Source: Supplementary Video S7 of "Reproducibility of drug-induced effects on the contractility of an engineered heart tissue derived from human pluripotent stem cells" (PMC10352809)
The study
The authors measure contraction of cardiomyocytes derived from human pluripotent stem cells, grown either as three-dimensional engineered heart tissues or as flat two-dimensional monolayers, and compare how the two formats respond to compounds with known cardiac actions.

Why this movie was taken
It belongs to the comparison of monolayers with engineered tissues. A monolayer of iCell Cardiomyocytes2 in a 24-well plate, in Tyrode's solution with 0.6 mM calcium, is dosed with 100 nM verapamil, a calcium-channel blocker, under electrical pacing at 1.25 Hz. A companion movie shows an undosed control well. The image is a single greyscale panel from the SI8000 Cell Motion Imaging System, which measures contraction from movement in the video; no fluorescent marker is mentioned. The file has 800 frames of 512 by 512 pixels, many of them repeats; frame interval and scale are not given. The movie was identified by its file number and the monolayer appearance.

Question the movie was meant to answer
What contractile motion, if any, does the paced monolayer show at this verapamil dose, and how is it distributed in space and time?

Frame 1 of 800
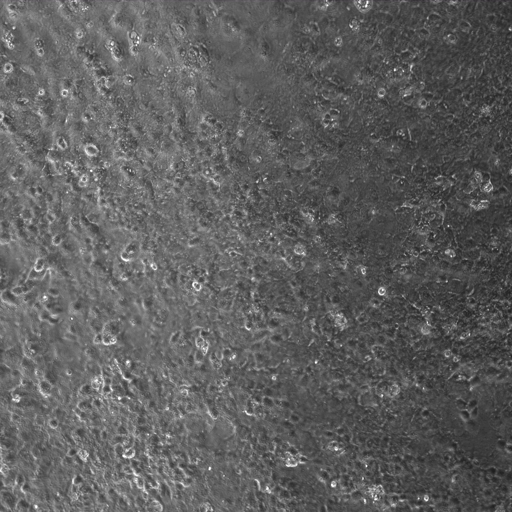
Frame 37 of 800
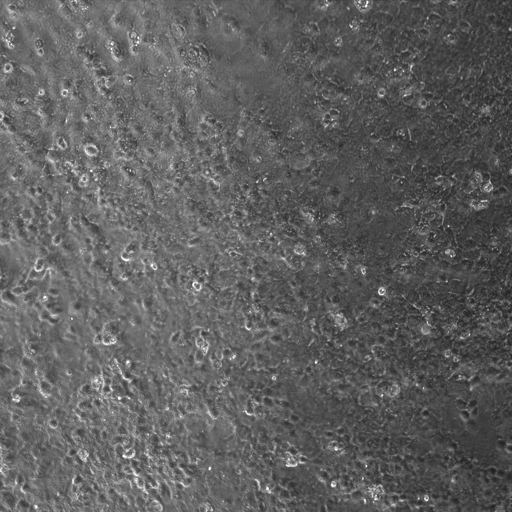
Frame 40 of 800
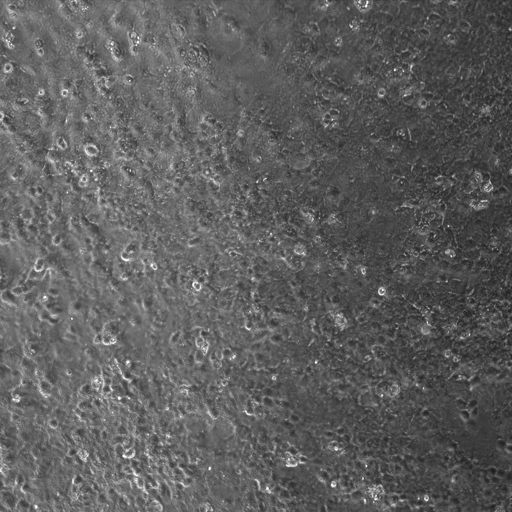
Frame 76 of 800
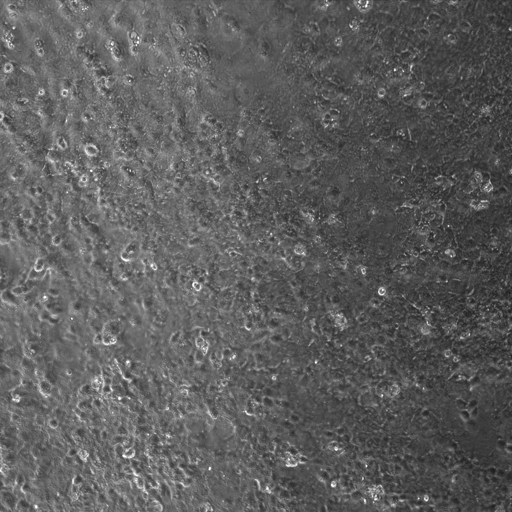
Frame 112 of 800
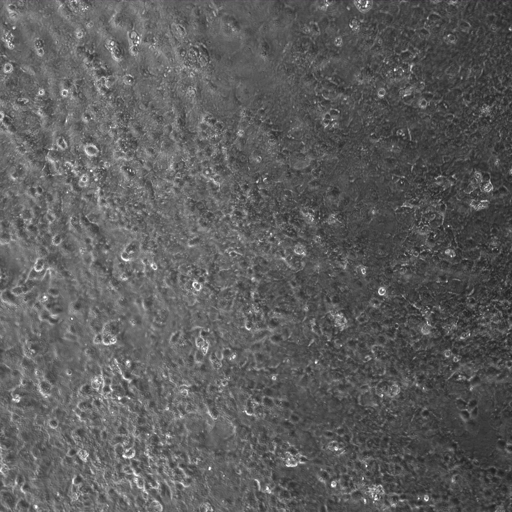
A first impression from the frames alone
Three beats per two expected stimuli, explained by one intrinsic interval plus pacing reset. Beats begin near frames 35, 81, 109, 155, 200, 228 and 275, so intervals run about 46, 28, 46, 45, 28 and 47 frames and repeat every 119-120 frames. If the control well's 60-frame beat is the 0.8 s pacing interval, this equals two pacing cycles. The arithmetic supports a simple model: a captured beat resets the pacemaker, a spontaneous beat follows 46 frames later, the next pulse (14 frames after that) fails, a second spontaneous beat comes at 92, and the pulse at 120 (28 frames later) captures. Assigning capture to the other beats fits worse: if the beat at 81 were captured, a pulse near 141 would come 32 frames after the preceding beat and should have captured too. If the beats at 35 and 155 were captured, the 28-frame interval would have no stimulus to explain it. The timings come from the notes' motion measurements; the model is inference. Movement is too small to confirm by eye in the still frames.

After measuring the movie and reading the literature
Drugged heart cells beat three times per two pulses
In one filmed well, a sheet of human heart cells given verapamil beats in an exactly repeating triplet, three beats for every two expected pacing pulses, most simply because its own rhythm is faster than the pacing and only every second pulse finds the cells ready to respond.

What cannot be tested comes first: the file has no stimulus marks and no unpaced record of this well, so which beat follows a pulse is inferred. Only one drugged well was filmed.

Heart cells in a sheet have their own rhythm, and an outside pacemaker commands them one-to-one only if it is faster. This movie appears to show the opposite case.

The triplet is real. After removing lamp flicker, block displacement gives 19 twitches over 800 frames, and 19 of 19 fit intervals of 45.5, 28.2 and 46.4 frames. The triplet lasts 119.998 +/- 0.007 frames. The one control well beats every 60.0 frames in 12 of 12 intervals; at 75 frames per second that is the 1.25 Hz pacing. The drugged sheet makes three beats per two pacing cycles. All four quarters share it. Looped video is excluded.

No two beats in a triplet are 60 frames apart, so at fixed latency only one can be driven. The reader chose the early beat by arithmetic. Movement shape agrees: the early beat is told from the others in 19 of 19 leave-one-out assignments, and its local timing differs too. A reset simulation with intrinsic period 45-46 frames gives 3:2 for refractory times of 16-27 frames.

Evidence against must be stated. The other two beats also differ slightly from each other (p 0.004; told apart in 12 of 13), though 7-11 times less in squared distance. Prematurity alone might change the early beat. The expected growth of jitter after capture was not seen, and all timings hold to under 1 ms, strikingly regular for a free pacemaker. A reset reentrant wave or late capture remains possible.

The paper says monolayers 'stopped beating synchronously' at this dose, and Fig 4 shows no rate. Table S20 lists a beat-rate change of -39% at this dose, labelled a decrease; by the sign convention of the same tables it is probably an increase, in line with the +50% seen here. No ivabradine step is described for verapamil monolayers, although the unpaced rate in Fig 1E is only about 48 per minute. That verapamil caused the faster rhythm is inference.

Whole-number locking of human stem-cell cardiomyocytes by phase resetting is already described (PMC12900431). What is left is one exact 3:2 example in a drug-assay monolayer, and a caution about reading such recordings as 1.25 Hz data.

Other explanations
(a) Beats 35/155 captured, 81 spontaneous, 109 a late capture of the pulse at 95 (latency 14 frames, about 185 ms): about 8%. It accounts for every beat; the small but significant difference between beats 35 and 81 leaves it room, but that difference is 7-11 times smaller in squared distance than those involving the early beat, and the two long intervals would be near-equal by chance. (b) Beat 81 captured: about 4%; beat 109 then needs another source, and a pulse 32 frames after a beat should have captured since 28 suffices. (c) A reentrant wave of about 45 frames reset by every second pulse: about 12%; it would explain the regularity and fast rate, and this field cannot exclude it. (d) Free-running triplets unrelated to pacing: about 3%; period agrees with two pacing cycles to about 0.015 frame. (e) Looped, repeated or dropped frames, or flicker: under 1%.

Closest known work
PMC12900431 (opened) is nearest: hiPSC-CM spheroids, phase response curves and N:M locking; early stimuli have no effect or delay, later ones trigger a beat, switch at phase 0.38-0.71. Same: human cardiac oscillator reset by periodic stimuli. Our inferred failed pulse at phase 0.30 and capture at 0.62 are compatible. Differs: spheroids, optogenetic drive, voltage readout; no verapamil or 3:2 case in the passages read. It cites Guevara, Glass and Shrier 1981 (not opened). PMC10352809 (opened): reports loss of synchrony and a beat-rate change at this dose, and that untreated EHTs can be paced only above their own rate. PMC6773847 (extracts): no verapamil match, not usable. Left as new: only the exact 3:2 pattern in one field-paced, verapamil-dosed monolayer.

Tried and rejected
Whole-frame differences: flicker. Jitter as a test of which beat is captured: all SDs 0.055-0.070 frame, at the fit error, not decisive. First onset maps showed no clear difference between beat types; replaced by leave-one-out and permutation tests. My earlier wording that the two spontaneous beats move near-identically was too strong: they differ at p 0.004 and, in the relaxation window, by a noise-corrected 0.017 against 0.095 and 0.066. My earlier statement that no rate is reported was wrong (Table S20). Literature searches for verapamil raising hiPSC-CM rate gave no direct match.

